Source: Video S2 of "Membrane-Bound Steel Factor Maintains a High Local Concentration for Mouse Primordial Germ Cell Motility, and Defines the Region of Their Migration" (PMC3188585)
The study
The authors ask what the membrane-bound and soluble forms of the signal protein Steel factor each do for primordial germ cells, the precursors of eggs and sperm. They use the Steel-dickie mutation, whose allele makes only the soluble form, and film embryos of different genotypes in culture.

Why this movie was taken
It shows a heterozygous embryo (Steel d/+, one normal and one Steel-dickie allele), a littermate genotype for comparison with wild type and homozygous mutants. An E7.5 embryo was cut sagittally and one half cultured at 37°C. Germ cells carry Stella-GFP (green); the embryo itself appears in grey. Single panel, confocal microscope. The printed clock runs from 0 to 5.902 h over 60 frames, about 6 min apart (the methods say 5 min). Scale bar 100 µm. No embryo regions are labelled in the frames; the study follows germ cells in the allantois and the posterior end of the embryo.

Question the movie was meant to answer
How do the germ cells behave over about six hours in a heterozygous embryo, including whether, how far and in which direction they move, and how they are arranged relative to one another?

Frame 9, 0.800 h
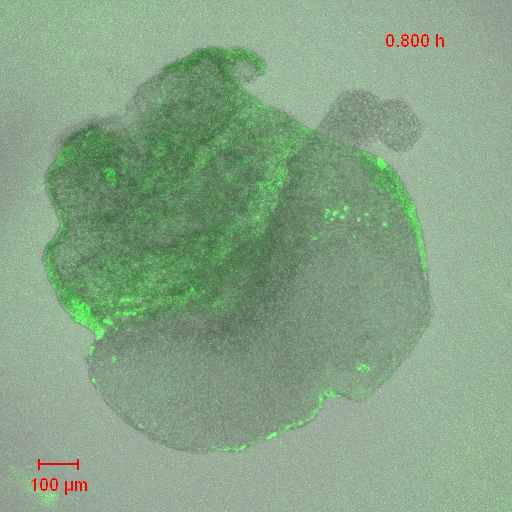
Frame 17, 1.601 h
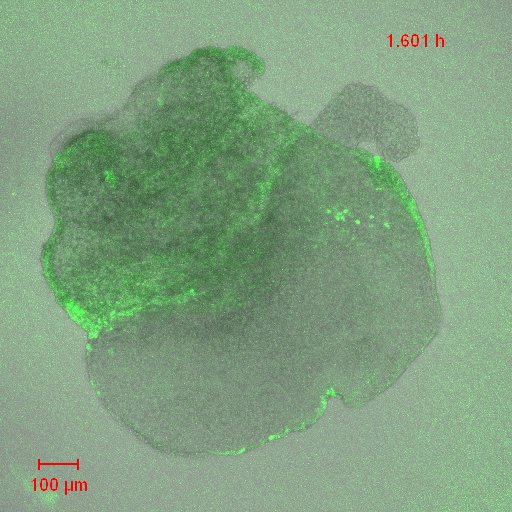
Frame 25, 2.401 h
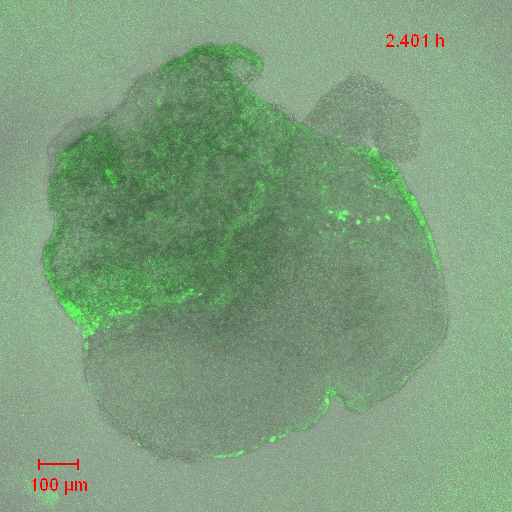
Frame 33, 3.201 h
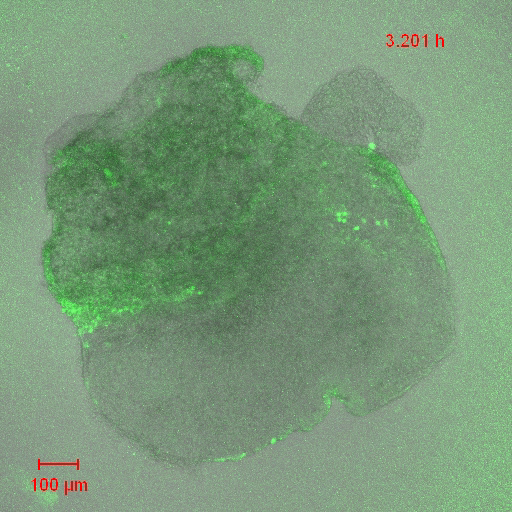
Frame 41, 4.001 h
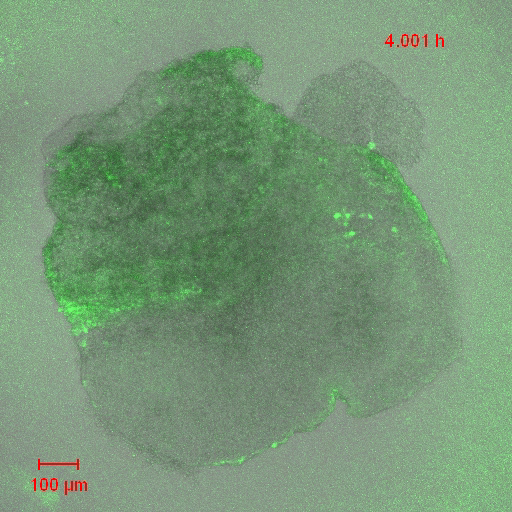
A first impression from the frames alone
Two germ cells converge, nearly meet, then head apart: possible contact repulsion. Seen: the cells close from about 45 µm to about 20 µm apart by 3.2 h. They then part, with centres about 26 µm apart at 3.3 h, about 45 µm at 3.5 h and about 70 µm at 4.0 h, moving in nearly opposite directions while the adjacent rim moves only a few µm. Inference: approach, brief proximity and immediate reversal of both cells is what contact inhibition of locomotion would look like. That could explain how germ cells disperse without a guidance cue. The notes describe approach and separation as separate events and do not link them. Local shear, or one cell moving in depth, could mimic it, and this is one pair.

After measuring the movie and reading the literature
Two germ cells approach, linger, then separate
One pair of mouse germ cells came close, stayed near each other for about an hour and then moved apart quickly, but the film does not show that they touched or that they pushed each other away.

What could not be tested comes first. The film is one optical plane without a membrane or somatic-nucleus label, so touching protrusions, depth and true local tissue motion are unknown. Contact inhibition can be neither shown nor ruled out.

What is seen, in one pair of cells in one heterozygous embryo, is real. Outer cell A and inner cell B come from 49 µm apart at frame 16 to 18.5 µm at frame 32, then part to 70 µm by frame 41. Both contribute equally. The tissue around them moves much less, and the two cells stay separately resolved.

The details differ from a collision and mutual recoil. The cells linger within 18.5-26 µm for about 0.9 h. A turns before the closest point and holds its new course; only B turns at the minimum. A darker gap stays between their bodies. Both cells also turn sharply when 49-79 µm from each other, and B, after leaving A, goes to another germ cell and stays near it.

Counting all encounters gives a mixed answer. Over 5-frame windows, cells part faster than they met in 5 of 11 encounters here (4 of 10 without this pair), 15 of 21 in wild type, 10 of 16 in rescued mutant and 26 of 60 in mutant. The three motile films pool to 30 of 48 (p=0.11), and no film differs from a time-shift null. Over 9 frames there is an excess here (n=4, p=0.015, carried by this pair) and in wild type (n=6, p=0.005, crowded tracks), but not in the other two. Sharp turns are commoner near neighbours in wild type and rescued mutant, which crowding could also cause. The parting itself is faster than unrelated displacements predict (0.002, pair chosen afterwards). These results go against a purely independent passage and keep repulsion open at about 12%.

The best reading, an inference at about 75%, is near passage of two irregularly motile cells, perhaps helped by a shared local rearrangement, since cells C and D part in the same period.

The source paper reports individual motility and draws these wandering tracks in Fig. 3C without timing or linking the pair. Contact inhibition as a dispersal rule is known in fly hemocytes, with visible contact and minute-scale synchrony. I found no report for mouse germ cells in a limited search. What remains new is the timing of one encounter, which is of low interest until pooled 3D tracking is done.

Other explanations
Contact inhibition of locomotion, about 12%. For: B turns at the minimum; fast parting; 9-frame excess in this movie and S1; in short windows departures beat approaches in 15 of 21 (S1, sign p=0.08) and 10 of 16 (S5); pooled over the three motile films 30 of 48 (p=0.11), or 8 of 13 over 9 frames (p=0.58), a check. Sharp turns are also commoner within 24 µm than at 24-40 µm in S1 (0.22 v 0.05) and S5 (0.40 v 0.14), a check, and in strict non-overlapping steps 4 of 15 near v 0 of 9 far in S1, and 1 of 3 v 0 of 6 in this movie. Against: A turns early; lingering about 0.9 h; no visible body contact; cells approaching a close neighbour do not afterwards point away (mean cosine -0.15, n=7 here; -0.16, n=57 S1; -0.03, n=23 S5; overlapping windows), a check. Crowding and tracking jitter can also raise turn counts near neighbours.
Shared tissue shear or rearrangement as main cause, about 10%. For: cells C and D part in the same period (22 to 51 µm, frames 31-40), a check. Against: patches of tissue move 5 µm or less per axis per 4 frames while A and B move about 15-21 µm, though transmitted light averages over depth.
Passing at different depths: not excluded, compatible with the best explanation. Steady brightness of A and B (38-65) means only that neither leaves the optical section.
Tracking swap of A and B, under 3%: both are separately resolved in frames 29-35. B and C are merged by the tracker before frame 23, so early distances rely on B being the brighter spot.

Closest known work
PMC3188585 (source, opened; nearest): the same film, tracks and individual irregular motility. Differs: no mention of the pair event. What is left as new is only the timing of one encounter.
PMC12998503 (opened, keyword passages): live mouse germ cells E7.5-E9.5 with long protrusions at the front, so contact without touching bodies is possible; no passage returned for 'contact inhibition' or 'repuls'.
PMC12409985 (review, opened, keyword passages): none returned for those words.
PMC4398973 (opened, keyword passages): contact inhibition in Drosophila hemocytes. Same: meeting, then parting, as a route to dispersal. Differs: visible contact, synchronised stages, minutes instead of about an hour.
PMC7479147 (opened; no match for repulsion or contact inhibition; abstract read): Drosophila germ cell clusters disperse through Tre1-oriented polarity.
PMC4761371 (abstract only): review of contact inhibition.

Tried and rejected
The first automated run on the main movie found no tracks because the scale bar was not detected; rerun at 2.56 µm/px. The encounter detector recovers the index pair (12, minimum 19, rise 51 µm at frame 32), so it can find such a case. A first claim that sharp turns are no commoner near neighbours was dropped: it holds for the overlapping-window count of this movie (0.30 near, n=27; 0.40 beyond 40 µm, n=20) but not for S1 or S5. Strict turn counts were too few to decide. The nearest wild-type event was checked by eye: it lies in a crowded field where a tracking swap cannot be excluded. Drift, and visibly touching bodies, were tested and rejected.

